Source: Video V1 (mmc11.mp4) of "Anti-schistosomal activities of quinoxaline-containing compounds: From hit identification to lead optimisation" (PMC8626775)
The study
The authors screen small molecules on cultured stages of the parasitic blood fluke Schistosoma mansoni, choose one quinoxaline compound (compound 22) for follow-up, and make analogues of it.

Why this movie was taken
It belongs to the tests of compound 22 on juvenile worms, recovered from mice three weeks after infection and cultured with compound for 72 h at 37 °C. Worms were scored for appearance and movement. Three labelled panels, side by side: left, DMSO (solvent control, 1.25%); middle, Cmp 22 (compound 22; tested from 0.156 to 10 µM, concentration in this clip not stated); right, AUR (auranofin, positive control, 15 µM). The images are greyscale transmitted light with no fluorescent marker. Magnification may differ between panels. No clock or scale bar is printed; frame interval and playback speed are not stated.

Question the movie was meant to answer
How do the shape, internal appearance and movement of juvenile worms compare between solvent, compound 22 and auranofin?

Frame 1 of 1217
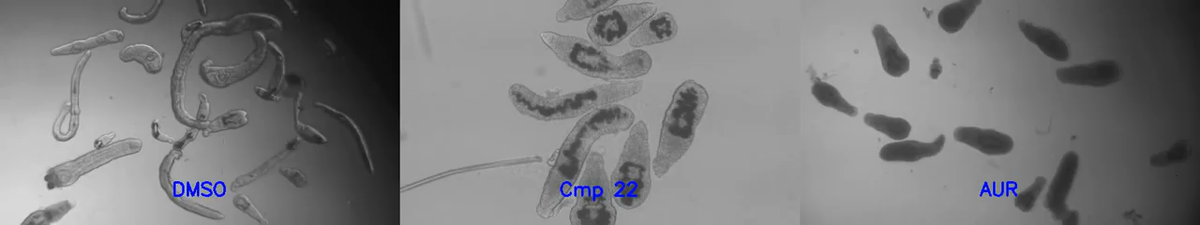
These are three-week-old juvenile schistosomes, blood-feeding flatworms that in the host would be maturing in the liver's portal vessels. Each is wrapped in a syncytial tegument over circular and longitudinal muscle, whose opposing contractions lengthen, shorten and bend the body, while oral and ventral suckers grip. The gut splits into two caeca that rejoin behind (PMC4309203); digested haemoglobin leaves dark haemozoin there, so pigment outlines the gut without a stain. The experiment asks whether 72 h in compound 22 disrupts this body, with auranofin, known to inhibit the parasite's redox enzyme thioredoxin glutathione reductase (PMC2217675), as the killing control.

The treatments have apparently already acted, since the groups differ at the outset. DMSO worms are translucent and varied in posture, many drawn out or curved, some short with dark gut loops, as expected if muscles are working independently in each animal. Compound 22 worms are mostly stout and tapered, with pale margins around broad, ragged-edged dark caeca, suggesting a dilated or damaged gut, though retained blood pigment could contribute. Auranofin worms are compact and so opaque throughout that the gut is mostly hidden, with only a faint loop in a few, consistent with contraction and tissue degeneration. Magnification may differ, so proportions are safer than size, and one frame cannot show who still moves.

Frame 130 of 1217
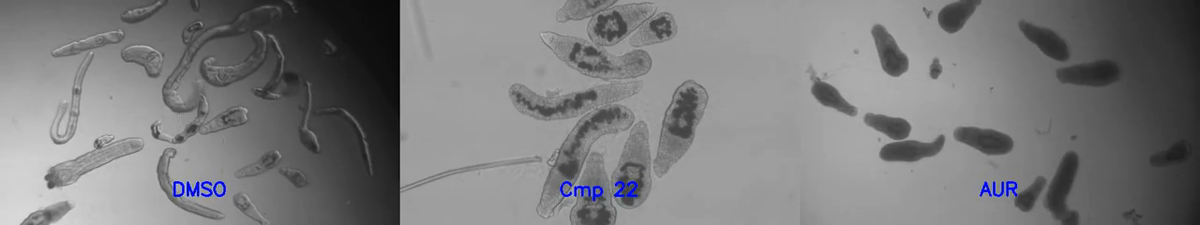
The DMSO juveniles are alive and their muscles are working. One worm shortens from a drawn-out thread to a stubby body, as longitudinal muscle would do by overcoming the circular layer. The large arched worm keeps its curve for most of the interval, then quickly pulls its free end back toward its neighbours. In a small worm beside it, the dark gut contents gather into one spindle, split into two pools, merge and split again. The schistosome gut is blind-ended and peristalsis is known to move lysed blood into it (PMC4309203), so this back-and-forth probably reflects body-wall and gut muscle squeezing pigment along it; twisting of the body could add to the effect. Activity is uneven, as several control worms barely change.

Compound 22 worms hold their postures, yet gut pigment still shifts inside some of them. In one tapered worm the pigment ring slowly breaks into separate pieces while the body outline stays put, and in the arched worm the long strand draws away from the dense mass at its front. That fits paralysis of the body wall with some gut-wall contraction left, rather than death. Auranofin worms show no change of shape; one slides slightly sideways as a whole, in the same direction as a loose speck nearby, so it is probably drifting.

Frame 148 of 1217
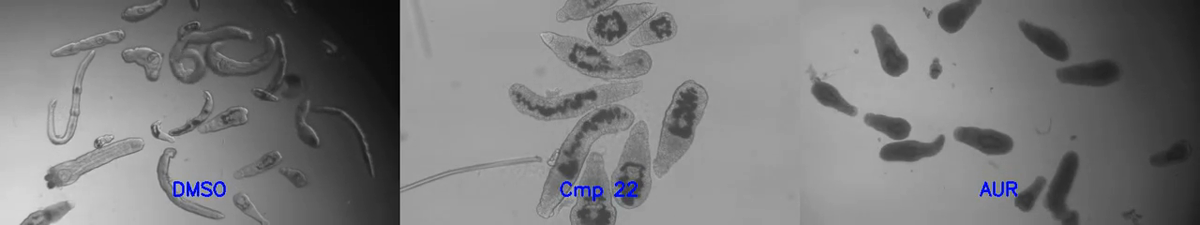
The large arched DMSO worm curls one end into a closed coil, then draws that coil steadily toward the rest of its body, widening it slightly into a ring at the end. Curling probably needs longitudinal muscle to contract more strongly on one side than the other, while the retreat suggests that the straighter part of the body shortens or bends too. These successive, regional movements point to working neuromuscular control rather than drifting.

Near the edge of the group, another control worm pulls in and thickens its drawn-out end. In the small pigmented worm, separate gut pools spread and join into one long streak, another round of the churning described earlier. Its pale end piece now parts from the pigmented body, so they are probably two worms that had been touching.

Compound 22 and auranofin worms keep their outlines throughout. Inside the tapered compound 22 worm, the separated pieces of gut pigment begin to close up again, so the break was reversible. Pigment that parts and returns in a motionless body is probably being squeezed by gut-wall muscle, which argues against death in that animal.

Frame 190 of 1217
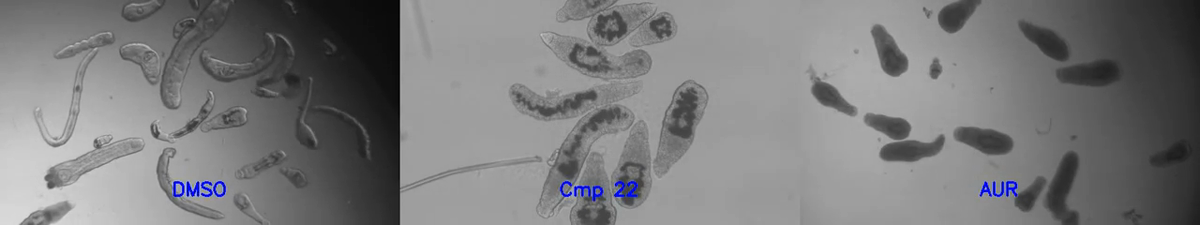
The large DMSO worm releases its coil. It first tightens the loop until the central gap nearly closes, then springs open into a hook and straightens more slowly into a thick, blunt-ended rod. Release probably combines relaxation of longitudinal muscle on the inner side with contraction on the outer side. Flatworms have no skeleton, so the tissue-filled body would transmit these forces hydrostatically. This reversal strengthens the case for active, alternating muscle control.

Other controls act independently: a stubby neighbour lengthens, a thread-like worm opens its hooked end, and the tapered worm rounds its narrow tip into a small bulb, perhaps its sucker-bearing end. In the pigmented worm, a dense gut pool spreads into a streak, continuing the churning. Its end again touches the pale piece, so my claim that they are two worms is less certain.

Compound 22 and auranofin worms show no comparable bending. In the tapered compound 22 worm one gap in the pigment ring closes while another stays open, so slow gut movement continues without body movement; nothing similar can be seen through the opaque auranofin bodies.

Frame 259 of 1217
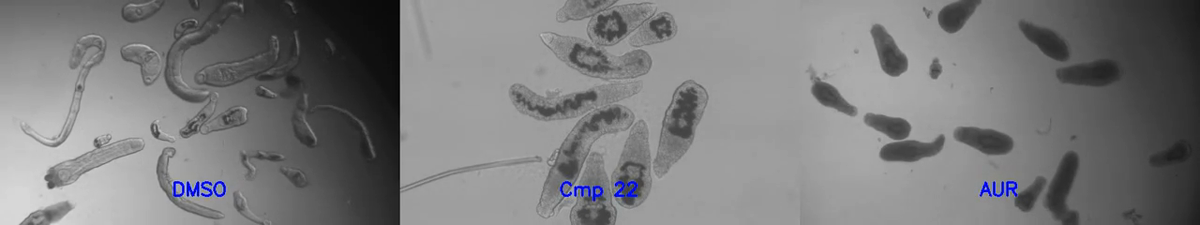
The DMSO worms keep reshaping themselves, each on its own schedule. The large worm that had straightened into a rod now bends slowly, then faster, into a J, probably as longitudinal muscle shortens along its inner side. A curved neighbour straightens and pushes out a rounded tip with a ring-like rim, probably the oral sucker, then largely holds that pose. What looks like one thread-like worm is two touching animals: the slender one continues opening its hook, while the upper one shortens and curls over its end, so the opposite movements are each worm's own.

In the small pigmented worm, gut contents condense into a dense pool. The body then kinks and shortens, and the pigment separates into two strands around a pale gap, perhaps the paired caeca coming into view. This begins before the large worm's tip reaches it, so it was not simply pushed. It also pulls clear of the pale piece, which belongs to another small worm with its own dark gut, settling my earlier doubt.

Compound 22 and auranofin worms still show no comparable bending. The last gap in the tapered compound 22 worm's pigment ring closes, completing a slow break-and-rejoin cycle.

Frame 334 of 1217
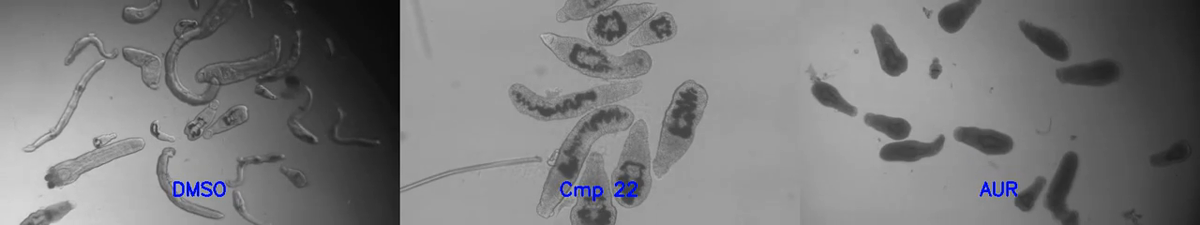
Two DMSO juveniles that had been touching move apart and act independently. The upper worm opens its hook into an arch and slides off the slender one, then stays fairly steady before its freed end thins into an S-shaped curl, probably by circular muscle squeezing while longitudinal muscle bends it.

The slender worm swings its short end region steadily into line with its body. A small bump at the pivot is probably the ventral sucker and the flared tip the oral sucker, making this the head region, which in trematodes is the more mobile, more heavily muscled part ahead of the ventral sucker (PMC4571110). Its dark gut spot stays put, so this bend did not visibly move its contents. Across the group, another thin worm pulls clear of a dark-bodied neighbour and hooks.

Compound 22 worms again keep their postures, but the long pigment strand in the arched worm thins and becomes beaded, and the tapered worm tilts its pale head tip very slightly. These changes are far smaller and slower than in the controls, yet the field around them is still, so some muscle probably still works. Auranofin worms show no change of shape.

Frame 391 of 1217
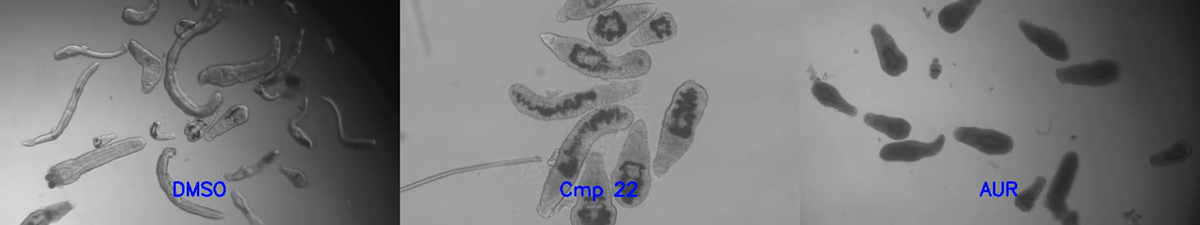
The large DMSO worm unbends its J into a broader curve. Its tip, which had lain against its tapered neighbour, slides off late and ends free, probably as longitudinal muscle on the inner side relaxes and the outer side shortens.

The upper worm, which had curled its freed end, extends that end early until its small, flared tip, probably the oral sucker, meets the pointed end of a bent neighbour. The two tips then stay together as the neighbour's end narrows and shifts away slightly, with the thread-like worm's tip following a little. That could be a weak sucker grip, but simple touching would look similar.

Elsewhere, a thin control worm opens its hook into a gentle bend, and the worm with spaced gut pigment straightens its elbow, then shortens and thickens.

Compound 22 worms still keep their postures, with the arched worm's gut strand thin and beaded and only small pigment shifts in a neighbour. The longer observation makes merely infrequent large movements less likely, but the slow gut changes mean these worms are probably not all dead. Auranofin worms stay unchanged.

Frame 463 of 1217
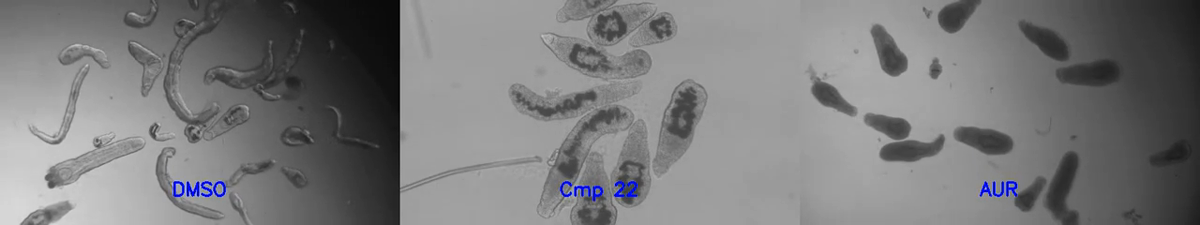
The DMSO juveniles keep switching between lengthening, shortening and bending. The upper worm stays drawn out against its bent neighbour for most of the interval, then quickly shortens and thickens away from it. The neighbour is not dragged along, so touching, or a grip released first, now fits better than firm sucker attachment. Near the edge of the group, a hooked control worm contracts early and folds into a closed loop, which it holds. The thread-like worm beyond it bends, straightens, briefly contracts into a stub and lengthens again, as expected when longitudinal and circular muscle dominate in turn.

The slender worm slowly swings its head region back out of line. A broader worm, showing an oral sucker and a ring that is probably the ventral sucker, bends late and probably rolls, since the ring is lost from view. The large arched worm sharpens its bend only at the end.

One compound 22 worm, lying apart from the rest, begins a slow movement of its own: its broad hind end tilts sideways by a few per cent of body width, and the pale window in its gut pigment widens. Its neighbours stay still, so this is probably weak muscle contraction rather than drift. Auranofin worms keep their shapes.

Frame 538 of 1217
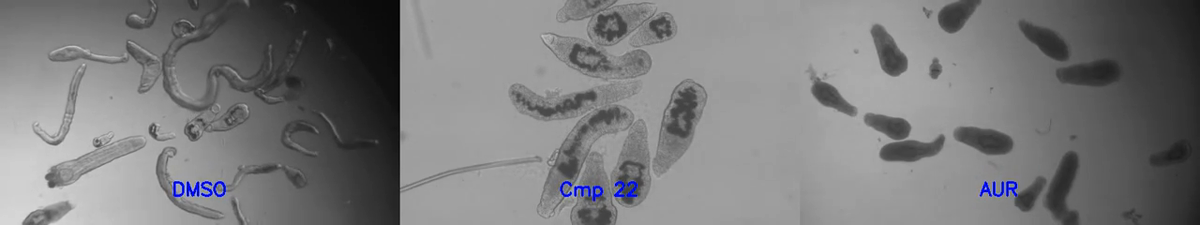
The DMSO juveniles show stretch-and-recoil cycles that each animal runs at its own pace. The upper worm, stubby after its last contraction, steadily extends a thin anterior-looking end until it again reaches its pointed neighbour, probably because circular muscle squeezes the fluid-filled tissues forward. Its return shows that the earlier withdrawal was reversible and fits probing.

The large worm behaves differently: it keeps its broad curve while lying across a small pigmented worm, then late and rapidly swings its free end out and up into a U, its tip meeting the tapered neighbour. This uncovers the small worm, whose round end ring, probably the oral sucker, stays in place, so the sweep did not drag it along.

The looped worm springs open into a hook, and the thread-like worm contracts and re-extends repeatedly. The worm with spaced gut pigment swings its pigmented body about a small knob at its elbow, probably its ventral sucker, which could be serving as an anchor, and ends touching a dark-bodied neighbour.

The hind end of the isolated compound 22 worm reaches its farthest tilt, and the arched worm's pigment strand parts from the mass behind it. Neither matches the controls' bending, and auranofin worms do not change.

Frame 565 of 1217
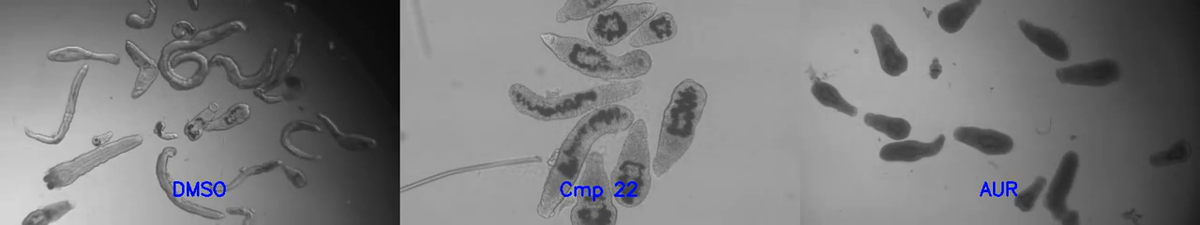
The large DMSO worm winds its free end into a full loop. The end peels off its neighbour early, sweeps inward quickly, then slows as its tip comes to lie against or across its own body. This probably takes strong longitudinal contraction along the inner side, while the far wall of the body holds its arc, so the bend stays regional.

The broad, blunt-ended control worm narrows and lengthens until its tip touches a small bent, pigmented worm, stays there briefly, then shortens and thickens steadily away. The bent worm's pigmented end compacts after contact: the pale gap in its gut contents closes into one dense mass and a small pale lobe appears, a shape that persists after the neighbour leaves. A touch response would explain this, but pushing, turning or a spontaneous contraction could too.

The upper worm again pulls its thin end back from the pointed neighbour late on, repeating its probing cycle. In this short interval compound 22 worms barely change, the isolated one still holding most of its slight tilt, and auranofin worms do not change.

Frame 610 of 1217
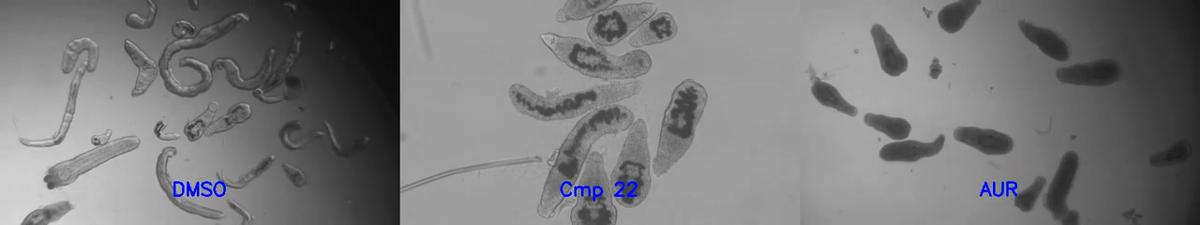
The upper DMSO juvenile turns a probing extension into a bend. It withdraws its thin end from the pointed neighbour early and quickly, becoming short and thick, then more slowly curls that end into a hook. Longitudinal muscle probably first shortens the whole body, then contracts more strongly along the inner side. The hook comes to rest against or over the slender worm's near end, which moves slightly into it. This could be exploratory contact, but overlap alone cannot show sucker grip.

The large worm holds its loop at first, then draws the tip away from its inner wall, opening the coil without straightening its outer arc. Bending is therefore still controlled regionally.

Toward the edge of the group, two worms that looked joined pull apart and curl separately. A gap also opens between the spaced-pigment worm and a dark-bodied neighbour, so part of what looked like one continuous body was contact between two animals.

The isolated compound 22 worm eases its hind end back and the window in its gut pigment narrows. A tilt that reverses by itself is hard to explain by drift, so weak muscle activity probably survives in it. Auranofin worms keep their shapes.

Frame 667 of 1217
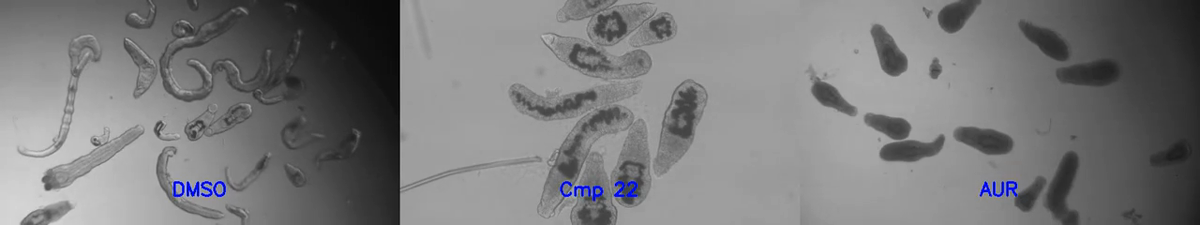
The slender DMSO juvenile sends rings of constriction along its body while its presumed ventral sucker stays nearly in place. The narrowings begin near that sucker and appear progressively farther back, turning a smoother tube into a row of bulges, and the dark gut streak beyond them shrinks to a compact spot. Circular muscle is probably contracting in bands, as in peristalsis, and the rings or shortening around the gut could concentrate its pigment. Its head region meanwhile relaxes from a sharp elbow into a smooth arc.

The broad, blunt-ended worm behaves differently. It holds its rod shape for most of the interval, then quickly narrows and lengthens forward from its free end while its dark opposite end stays put, as circular squeezing would produce. The upper worm tightens and reopens its hook against the slender worm's end, and near the edge of the group two thin worms touch again before one curls away.

Compound 22 worms show neither constriction waves nor extension; the isolated one only continues its slow return toward its earlier posture. Auranofin worms do not move.

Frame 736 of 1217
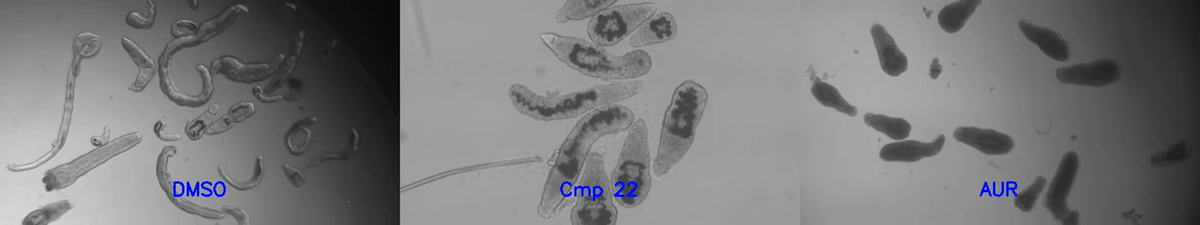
The DMSO juveniles combine whole-body shortening with regional bending and gut mixing. The bent worm beside the large one first smooths out its S-curve, then quickly becomes short and stout and stays so, probably as longitudinal muscle contracts along its whole length. The large worm meanwhile opens its loop gradually into a hook with a free tip, as inner-side muscle relaxes while the outer arc is kept.

The upper worm tightens against the slender worm's end into a nearly closed disc. The slender worm's bulges soften and its head region swings back toward the body line, so those constrictions were transient, as peristalsis would produce. A hooked worm near the edge of the group closes into a ring late.

In the compact worm with the round end ring, pigment clumped at the rear spreads into a looped outline with pale gaps. Its body hardly moves, so gut-wall muscle could be doing this mixing. The wedge-shaped worm beside it deepens a waist across its middle, probably a band of circular contraction.

Compound 22 and auranofin worms show no comparable movement; the isolated compound 22 worm has recovered most of its tilt and its gut changes little.

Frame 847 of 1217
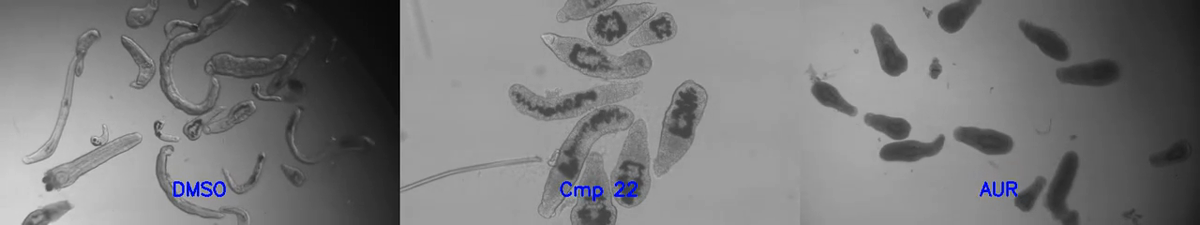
The slender DMSO juvenile pulls in its head. It keeps the thin region ahead of its presumed ventral sucker stretched at first, then quickly shortens it into a thick, blunt tip and partly re-extends it more slowly. Longitudinal muscle probably shortens the head and circular muscle narrows it again. The sucker region barely shifts, which fits anchorage, although the side bump seen earlier is lost against the body, so the worm probably also rolls. Behind it, the body's bulges smooth further, supporting transient constriction.

The upper worm unwinds from its disc into a hook, then a short, nearly straight body. Near the edge of the group, the ring-shaped worm opens into a hook, straightens, bends again and ends as a long curve touching its neighbour. The stout worm beside the large one lengthens into a broad rod, so its earlier contraction was reversible; the large worm keeps its hook. The compact small worm draws its head end out into a thin neck while its gut-filled rear narrows.

Compound 22 worms hold their postures, but the gut strand of the arched worm thins again and pigment shifts slightly in a neighbour. Auranofin worms show no change of shape.

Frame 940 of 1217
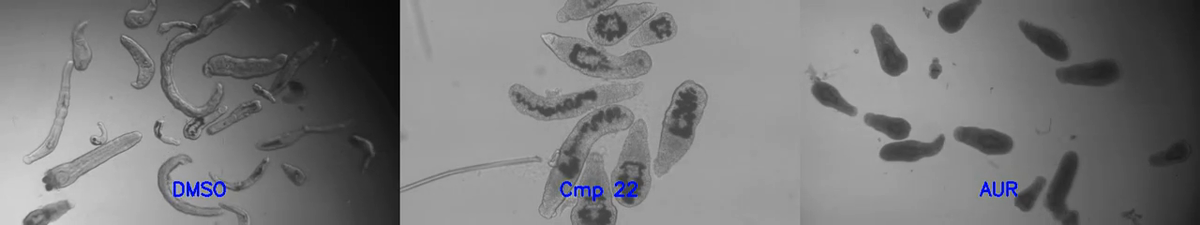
The DMSO juveniles alternate holding still with fast reshaping. The wedge-shaped small worm keeps its waisted shape and looped gut almost throughout, then late and quickly narrows and straightens, and its gut pigment collapses into a streak. Circular muscle probably squeezes body and caeca together, although rolling could exaggerate the narrowing. Beside it, the compact pigmented worm holds out its thin neck, whose tip opens into a clear ring, probably the oral sucker flaring or turning into view, while its dark gut stays put.

The thin worm below tightens from a V into a U, springs nearly straight, then lifts its tip again. A worm with a small hooked tip holds still and then suddenly bends its front into a broad arc. Near the edge of the group, the long curved worm coils, pulls away from its neighbour and draws out straight. The upper worm forms a brief hook and lengthens.

Under compound 22 the arched worm's rear gut mass pinches into separate lobes while its outline hardly moves, probably by local gut-wall contraction. Auranofin worms show no change of shape.

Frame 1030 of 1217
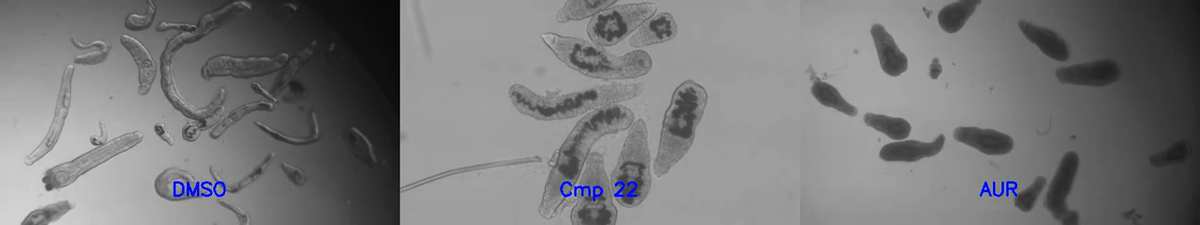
The DMSO juveniles keep reversing their bends. The worm with its front curved over a broad arc first unbends that end steadily until it stands nearly straight, then quickly curls it back and tightens it into a coil. Its rear half draws in during the same interval, so longitudinal muscle probably shortens the whole body as well as bending the front.

The upper worm stretches into a thin curve, as circular squeezing would produce, then thickens and folds into a hook. The long straight worm near the edge shortens early and fast, then draws out again into a bent hook.

The compact pigmented worm reaches its ringed tip forward, then pulls it partway back on a thicker neck. The ring comes and goes at that tip, supporting an oral sucker, while the dark gut behind barely shifts. Beside it, the wedge-shaped worm lengthens, narrows and bends its pigmented end, and pale bands appear across its middle, perhaps the ventral sucker turning into view. The small bent worm straightens and shortens.

Under compound 22 the arched worm's gut lobes start to close up and the tapered worm's pigment ring changes outline, while their bodies stay in place. Auranofin worms show no change of shape.

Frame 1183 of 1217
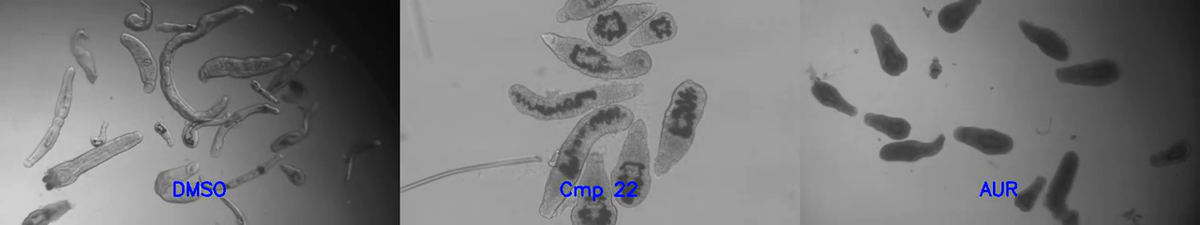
The DMSO juveniles are probing with their front ends while their mid-bodies stay nearly still. The wedge-shaped small worm curls its pale free end quickly into a hook, deepens it, then opens it more slowly into a blunt rod angled away from its pigmented half, as if longitudinal muscle shortens one side and then relaxes. The pale bands across its middle sit at the pivot and project as small bumps, supporting the rim of a ventral sucker. The compact pigmented worm beside it draws its neck out longer and thinner, and its gut-filled body becomes teardrop-shaped, fitting circular squeezing.

The coiled worm opens its coil and settles into a stout form, showing a ring at its tip, probably the oral sucker. The V-shaped worm rounds into a U, then curls up toward a dark-bodied neighbour, while the upper worm ends short, clear of the slender worm.

Under compound 22 the arched worm's gut lobes merge, so that pinching was reversible, and its forward strand then thins and gathers into beads. Its body wall hardly moves. Auranofin worms show no change of shape.

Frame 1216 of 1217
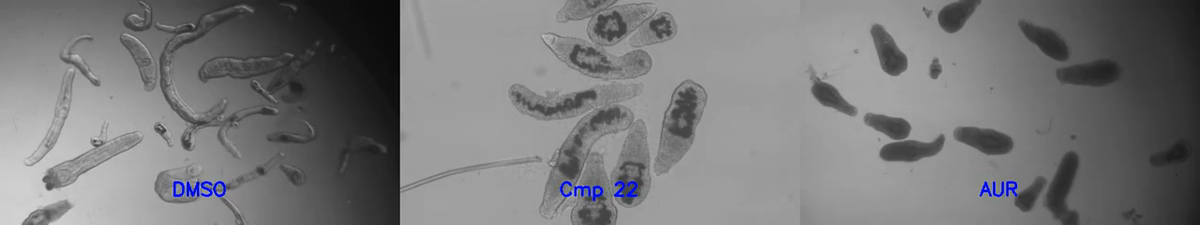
The DMSO juveniles are still moving actively as the clip ends. The upper worm, short and clear of its neighbour at the start, quickly thins and folds its front into a hook. It then brings the bend back close to the slender worm's end and keeps reshaping it, ending with a thin tip held out to the side. The wedge-shaped worm curls its front again and draws it out to a point, with a small disc, probably the ventral sucker, standing out at the pivot. A long, bent worm near the dark-bodied neighbours holds its shape for most of the interval, then draws up into a short arch, as longitudinal contraction would do. Near the edge of the group, a V-shaped worm folds almost closed and reopens. The large worm largely keeps its curve.

The arched compound 22 worm's gut strand separates into distinct clumps, so pigment still moves at the end although no worm in that group bends visibly. Compound 22 has therefore abolished normal body motility, but slow gut and posture changes suggest that several worms are alive and deeply paralysed. Auranofin worms show general darkening and no change of shape, which fits death without proving it. The movie cannot identify compound 22's target.

